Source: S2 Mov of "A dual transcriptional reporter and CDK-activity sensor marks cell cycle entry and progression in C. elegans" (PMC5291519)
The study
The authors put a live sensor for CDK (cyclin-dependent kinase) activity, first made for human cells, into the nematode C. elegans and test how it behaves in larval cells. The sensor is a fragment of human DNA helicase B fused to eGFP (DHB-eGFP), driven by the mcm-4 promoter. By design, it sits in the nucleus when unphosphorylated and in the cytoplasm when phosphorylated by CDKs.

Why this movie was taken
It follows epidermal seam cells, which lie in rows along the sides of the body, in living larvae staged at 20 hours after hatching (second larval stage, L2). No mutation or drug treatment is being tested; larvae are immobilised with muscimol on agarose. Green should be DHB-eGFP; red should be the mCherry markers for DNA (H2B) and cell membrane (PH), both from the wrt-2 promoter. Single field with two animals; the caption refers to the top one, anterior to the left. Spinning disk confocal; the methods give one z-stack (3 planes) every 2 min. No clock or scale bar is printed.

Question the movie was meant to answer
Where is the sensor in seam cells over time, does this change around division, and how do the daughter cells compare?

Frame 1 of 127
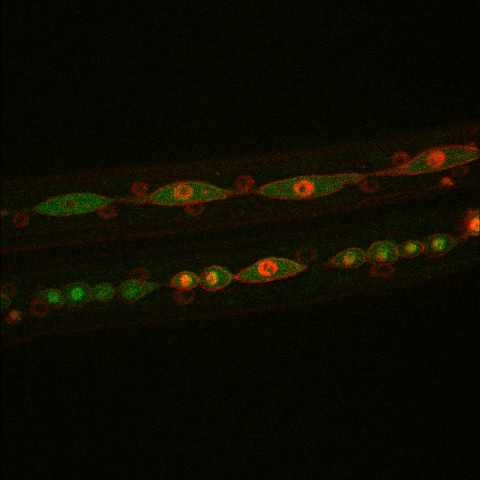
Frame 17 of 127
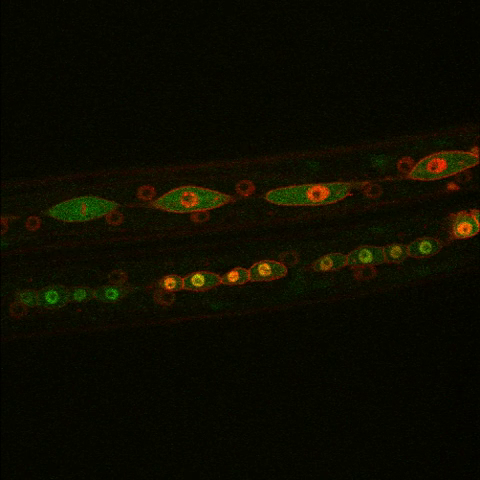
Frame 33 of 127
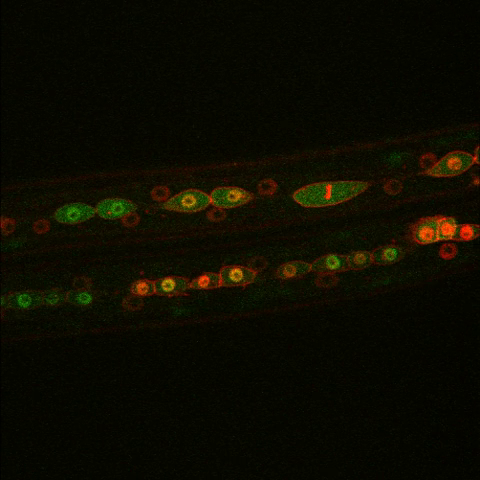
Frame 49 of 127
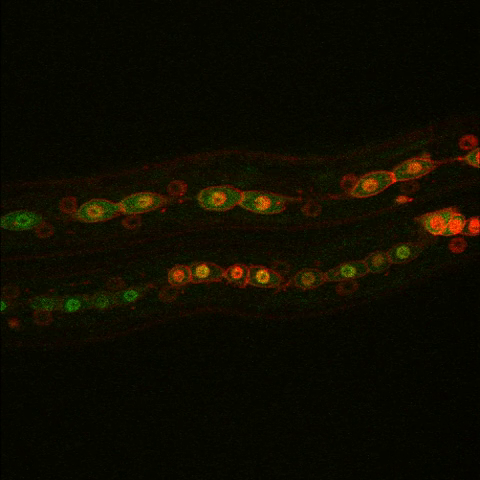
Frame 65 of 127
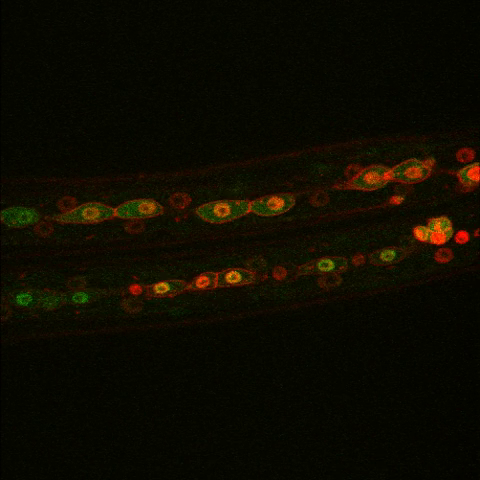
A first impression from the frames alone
The anterior sister repeatedly runs ahead of the posterior sister after the symmetric division. Seen: in the lower larva the more anterior cell of the probable V3 lineage is already two daughters at frame 1, while its posterior neighbour divides only at frame 7. In the upper larva the V3 posterior sister keeps more nuclear sensor, and anterior V3 and V4 sisters have the more depleted nuclei at frames 112-114. At frames 116-117 the probable anterior V2 sister divides alone. Inference: daughters of a division called symmetric may differ in CDK timing along the body axis, perhaps through inherited Wnt polarity, unequal size or neighbour contact. Several lineages point the same way, but counts are small and some identities are inferred.

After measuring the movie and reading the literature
Sister skin cells divide out of step
After a skin stem-cell division in young worms that is described as equal, the two daughters drift out of step before dividing again; the front one was ahead in 6 of 8 pairs and the rear one in 2 of 8, which is too few to show a direction.

The evidence does not establish a direction. In this second-stage larval division the front daughter was ahead in 6 of 8 pairs from two larvae (p = 0.29), and the rear one in two.

What is clear is that the sisters do not stay together. In all four pairs whose next mitosis could be ordered, one divides earlier. In the lower larva V3.pa has divided before the movie starts while V3.pp enters anaphase at frame 7. In its V2 pair the daughters of V2.pp are still refilling their nuclei with sensor at frame 1, while those of V2.pa have finished. On a second flank of the upper larva, V2.pa divides at frames 116-118 and V2.pp has not divided at least 20 minutes later. The lower V4 pair is reversed: V4.pa's daughters refill later, and the posterior hypodermal daughter fuses five frames earlier than the anterior one. In V2 and V3 the same fusion order is anterior first.

The sensor ratio is weaker evidence. On the first flank the anterior sister of V2, V3 and V4 has a 13-15% higher ratio after frame 84, and the sign follows the animal when it turns round at frame 105. But the anterior nuclei are also dimmer in red. With red matched, the excess falls to 7% in V2 and 4% in V3, where it is no longer distinguishable from zero; V4 keeps 13%. The V3 pair on the second flank goes the other way in 6 of 6 frames. Early after division V2 also favours the posterior.

One round later, in the L3 movie, one of two cousin pairs has the anterior cell first, so there is no general head-to-tail clock.

The paper plots part of this without saying so. Fig 2D prints 1.13 anterior against 0.99 posterior for this V2 pair, and the Fig 2E anterior mean rises above the posterior after about 130 minutes, though one of its three pairs does not. The text calls the daughters very similar. Some of those cells are probably the ones measured here. Fig 3 and S2 Fig concern first-stage larvae.

Ordinary variability between sisters is therefore the best explanation at about 55%, and a real anterior bias with exceptions about 35%. Wnt polarity is untested here. It is plausible because POP-1 and APR-1 stay unequal in this division and the sisters differ in Wnt transcripts. What would decide it is the order of anaphase in many V1-V4 and V6 pairs in unanaesthetised larvae, then in Wnt-pathway mutants.

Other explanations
(a) A real anterior-early bias with exceptions (about 35%). For: 6 of 8 pairs, the long lags are anterior-first, Fig 2E. Against: p = 0.29, two animals, two reversals. 
(b) Focus or measurement bias as the sole source (about 5% for mitotic order, about 50% for most of the late ratio excess in V2 and V3). For: log ratio correlates with red a/p (r = -0.24, -0.46, -0.46) and correction shrinks the excess. Dim red can also mean an enlarged late-cycle nucleus, so the correction may overcorrect. Against: it cannot make one sister divide first, and V4 keeps 1.13. 
(c) Unequal sister size. Anterior/posterior area 1.07-1.19 in V2, 1.0-1.17 in V3, 0.91-1.16 in V4; V4 late leads while smaller. Not excluded, weak. 
(d) Muscimol and mounting stretch small lags (about 5% as sole cause): upper V3 stays near 0.7 for an hour; absolute lags may not be physiological. 
(e) Orientation error: unlikely on the first flank (V5 cluster, weak V1 pair), inferred on the second. 
(f) Inherited Wnt asymmetry as cause: untested here; published asymmetry makes it plausible only.

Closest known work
Nearest: PMC5291519 (source, opened): plots a late anterior lead (Fig 2D/E), calls the sisters similar, gives no division order. PMC6899014 van der Horst 2019 (opened by passages; its Fig S1A not seen): same division and lab; POP-1 and APR-1 asymmetric in it; both daughters progress at once and anterior daughters enter the next mitosis about 2 h later; no sister comparison in passages read. PMC13439692 (2026, opened): pa and pp differ in Wnt transcripts, POPHHOP higher in pp in 58% of pairs; no timing in passages read. PMC5512614 Gritti 2016 (opened by passages): seam division timing compared between lineages, 20 min resolution; no pa/pp order found. PMC7880687 Adikes 2020 (opened by passages): CDK sensor, no seam sister timing found. Sulston and Horvitz 1977 was not available and its lineage chart may show the order. Left as new: only the division order and lag of four pairs, including one reversal.

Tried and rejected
Automated tracking by global shift lost the cells; its numbers were discarded. Ratios from the first segmentation include false nuclei in cell necks and were not used. Threshold-crossing times are noisy and inconsistent: V2 at 0.7 posterior first (65 vs 73), at 0.8 and 0.9 anterior first (79 vs 82, 79 vs 99); V4 anterior first at all three; V3 posterior never crosses. Not used as primary evidence. Lower V6 and second-flank V1 pairs could not be ordered. L3 cousins are mixed. My earlier reading that the late ratio lead is a robust 13-15% was withdrawn after focus matching, as was a 6 of 7 count before second-flank V3 was measured.

